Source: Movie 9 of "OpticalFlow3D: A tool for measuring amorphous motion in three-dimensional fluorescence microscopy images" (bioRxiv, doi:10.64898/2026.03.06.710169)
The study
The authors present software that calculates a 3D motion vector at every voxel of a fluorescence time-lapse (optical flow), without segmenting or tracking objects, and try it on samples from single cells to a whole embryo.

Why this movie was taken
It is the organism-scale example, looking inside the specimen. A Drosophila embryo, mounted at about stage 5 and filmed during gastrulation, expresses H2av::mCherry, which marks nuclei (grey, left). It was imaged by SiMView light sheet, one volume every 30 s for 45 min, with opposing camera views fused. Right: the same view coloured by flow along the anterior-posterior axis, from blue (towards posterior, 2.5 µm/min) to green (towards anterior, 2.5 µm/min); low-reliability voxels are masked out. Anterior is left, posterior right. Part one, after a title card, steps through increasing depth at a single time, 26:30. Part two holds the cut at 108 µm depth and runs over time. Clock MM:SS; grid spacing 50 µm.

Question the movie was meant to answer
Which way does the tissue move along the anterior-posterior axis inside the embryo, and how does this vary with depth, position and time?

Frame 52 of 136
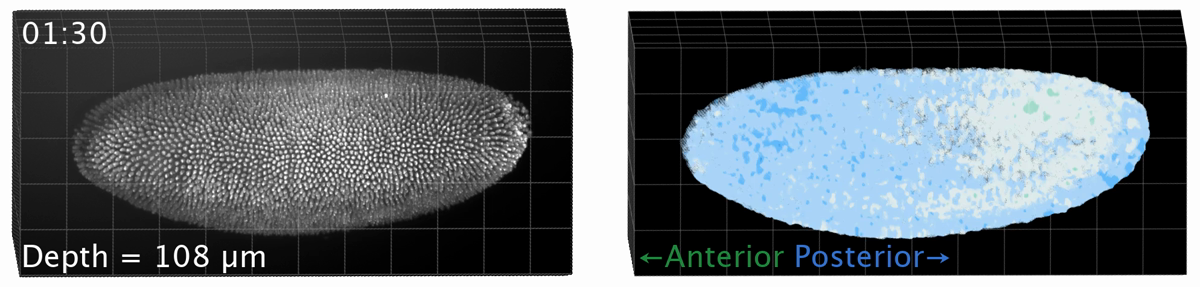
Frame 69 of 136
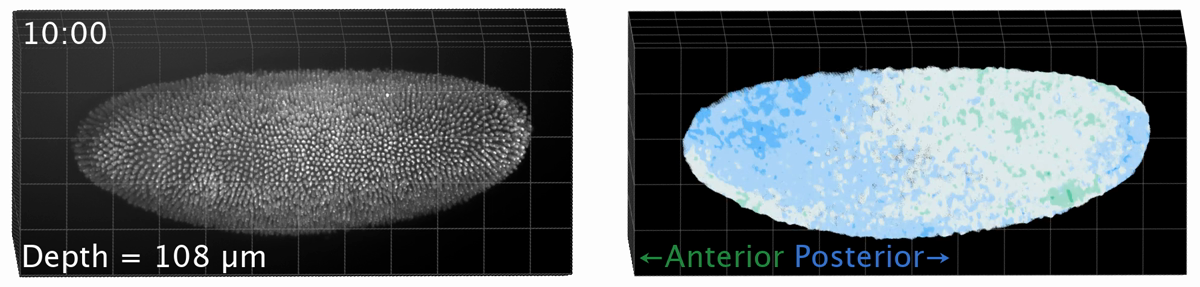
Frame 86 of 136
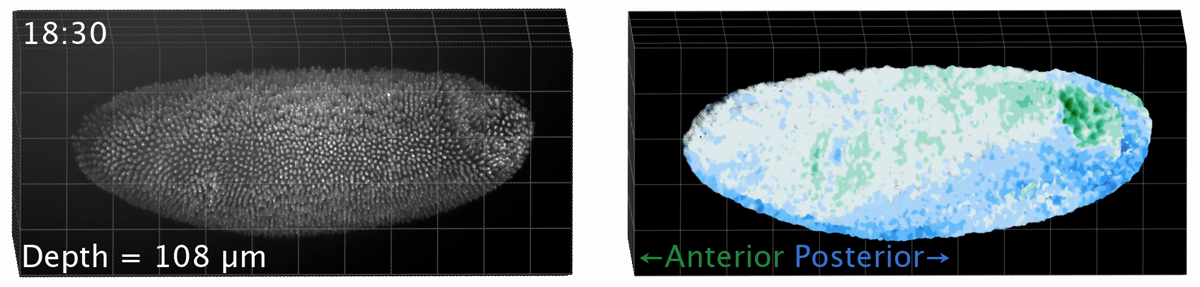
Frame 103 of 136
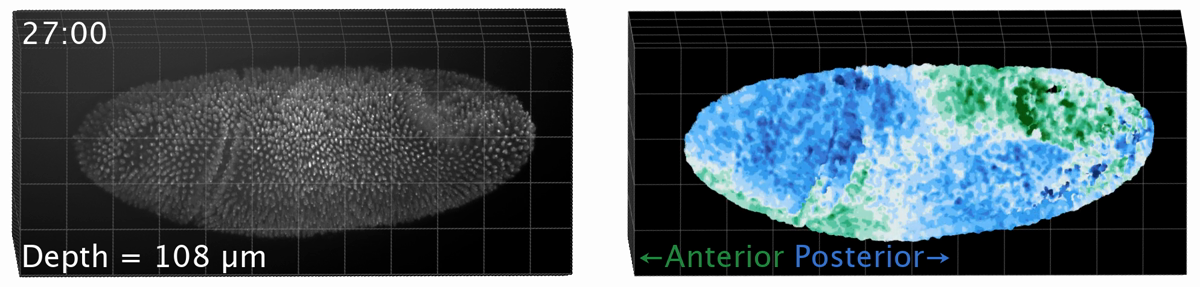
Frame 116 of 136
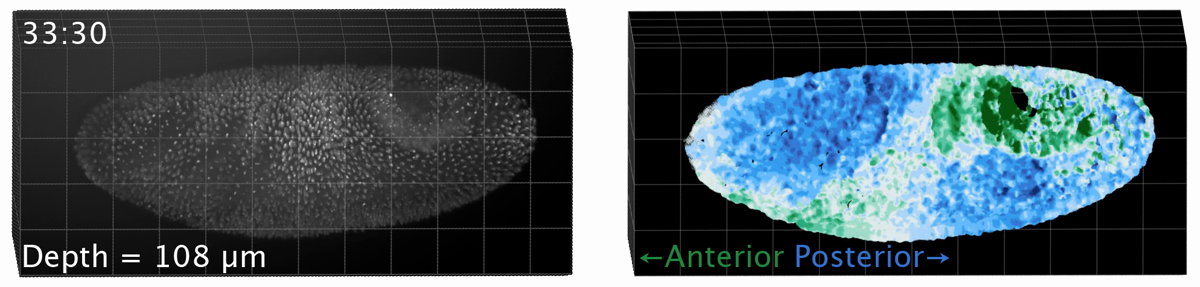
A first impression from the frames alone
The nascent cephalic furrow shows three flow bands: cells on both sides move headward while the line between them moves tailward. Seen: from about 16:30 and clearest at 18:30–20:00, a narrow tailward stripe lies between two headward patches while the rest of the head is almost still. A symmetric fold drawing in both neighbours would show tailward motion in front and headward motion behind. Here only the posterior side converges on the stripe, and the anterior side moves away from it. The pattern comes before the head-wide tailward stream, so that stream cannot have produced it. Inference: the fold may start asymmetrically, recruiting mainly trunk cells. Alternatively, initiator nuclei move inward and tilt toward the posterior, so their axial motion reports the lean of the fold rather than surface flow. A small uniform drift could hide or add to the asymmetry because speeds are low.

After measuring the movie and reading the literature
Trunk cells close in on the early head fold
As one fly embryo's head fold forms, nuclei just behind the fold on the lower side of one flank move headward about twice as fast as their surroundings while those in front only share the general drift of the tissue; the published flow map's extra headward band in front and thin tailward line are real colours but nuclear tracking in the same movie does not reproduce them.

The cephalic furrow separates head from trunk at the start of fly gastrulation. A narrow row of initiator cells shortens and pulls the surface inward (known: PMC12527948). The first reader saw three flow bands as the fold appears: cells on both sides going headward, the line between going tailward.

What came out against it first. When nuclei are tracked in the grey panel, 2 of 10 on the fold line move tailward, and those in front are no faster headward than the rest of the head (11 of 21, chance). The head is not still: none of 50 tracked head nuclei moves tailward. A bright speck shows a tailward drift of 0.17 µm/min, about the size of the stripe's mean signal, so its tailward sign is not secure before 20:30.

What holds. In the published colours the bands are present in 5 of 5 frames from 18:30 to 20:30, with contrast 0.85-0.97 steps against at most 0.33 elsewhere, and they precede the tailward head stream. Tracking confirms the posterior band: 25 of 25 linked nuclei behind the fold beat the head's headward speed, at 1.12 against 0.50 µm/min, and three linking gates agree. A straightened kymograph shows trunk columns bending into an anchored column.

Its limits are clear. Only 54% of the posterior nuclei survived linking. Dorsal rows of the same flank show no such asymmetry (7 of 14). Two minutes or more earlier there is only a broad gradient from head to trunk, not specific to the fold. On the outer dorsolateral surface in Movie 8 both sides converge. So "the furrow recruits mainly trunk cells" is too wide: the claim covers one inner, ventrolateral patch of one embryo for about three minutes.

The extra anterior band and stripe remain unexplained. Nuclei simply moving inward gave at most 0.03 µm/min of false axial signal in a simulation with the paper's smoothing. Local basal spreading or a leaning fold could produce the pair. But panel alignment is uncertain by about 9 µm, depth motion is not shown, and the grey view overlays depths. Cause is untested.

The paper shows the furrow in Fig. 6 at 26:30 as a junction of opposite flows and does not discuss onset. The nearest paper opened describes the wild-type fold as symmetric compared with ectopic folds, without speeds for each side in the passages read. Specialised furrow studies could not be opened and may hold the answer. Three-component flow on both faces and flanks of several embryos would decide it.

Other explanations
1. Local spreading of basal ends about the fold, giving the anterior band and stripe as a divergent pair (about 25%). For: with grid alignment (14 px) the dark gap at frames 89-91 (-12) lies between the colour's anterior minimum (-17 to -20) and the stripe (-2 to 0); a simulated true divergence of 0.3 µm/min is recovered by my Lucas-Kanade copy. Against: column separation does not grow over frames 89-95 (11-12 px), the gap detector jumps before that, local flow matching prefers 22 px alignment, which puts the stripe on the gap, and tracked anterior nuclei are not faster than the head (11 of 21).
2. Flow algorithm error from inward motion (5-10%). Simulation with the paper's smoothing gave at most 0.03 µm/min of false axial signal. Idealised: no blur, dimming or tilting, so other errors remain.
3. Uniform drift. Cannot make bands, but can supply the stripe's weak tailward sign.
4. Leaning fold with initiators tilting tailward. Not excluded; the stripe becomes clearly tailward only from frame 91.
5. Noise. Rejected for colour: contrast 0.85-0.97 against 0.33 at most elsewhere.
6. Projection: the grey view overlays depths, so tracked and coloured points may lie at different depths. Not excluded. In Movie 8's whole-volume projection, ventrolateral tracks run headward (-0.2 to -0.9) where the surface colour is strongly tailward (about +2 steps), so tracking there does not test the outer surface.

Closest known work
Nearest opened: PMC12527948 (passages). Initiator cells shorten apicobasally by lateral myosin, coupling spreads the fold, wild-type folds are described as symmetric compared with ectopic ones, and strain rate at the head-trunk region was measured by PIV. Same structure. Left as new: nuclear axial speeds on each side of the fold at onset on the inner face, in one embryo.
PMC12527943 (passages): furrow as a stress-relief fold; no onset asymmetry in the passages read.
PMC5843464 (passages): whole-embryo flow timed to furrow onset on a mid-plane surface; no per-side furrow speeds in the passages read.
PMC4846315 (abstract only): embryo-scale mechanics, ventral furrow.
Not found by search in the open collection: Eritano 2020, Popkova 2024 and Spencer 2015 (known from the reference list). They may already contain this.

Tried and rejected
Drift as sole cause of banding. Noise (sliding template). False flow from pure inward motion (simulation). Linking gate as the cause of the posterior result (1.0, 1.3, 1.8 px agree). Near-flank repeat by tracking Movie 8: projection mixes depths and disagrees with its surface colour, so unusable as a test; few survivors around the dorsolateral fold, though tracks there run 0 to +0.1 in front and about -0.5 behind. Fold shoulder separation before frame 89: detector jumped. Tracks after frame 90: too few survivors near the fold. Depth pass exists only at 26:30. Movie 7 gives only the dorsal-ventral component. Panel alignment is uncertain by about 8 px (9 µm): grid says 14, local flow matching 22.

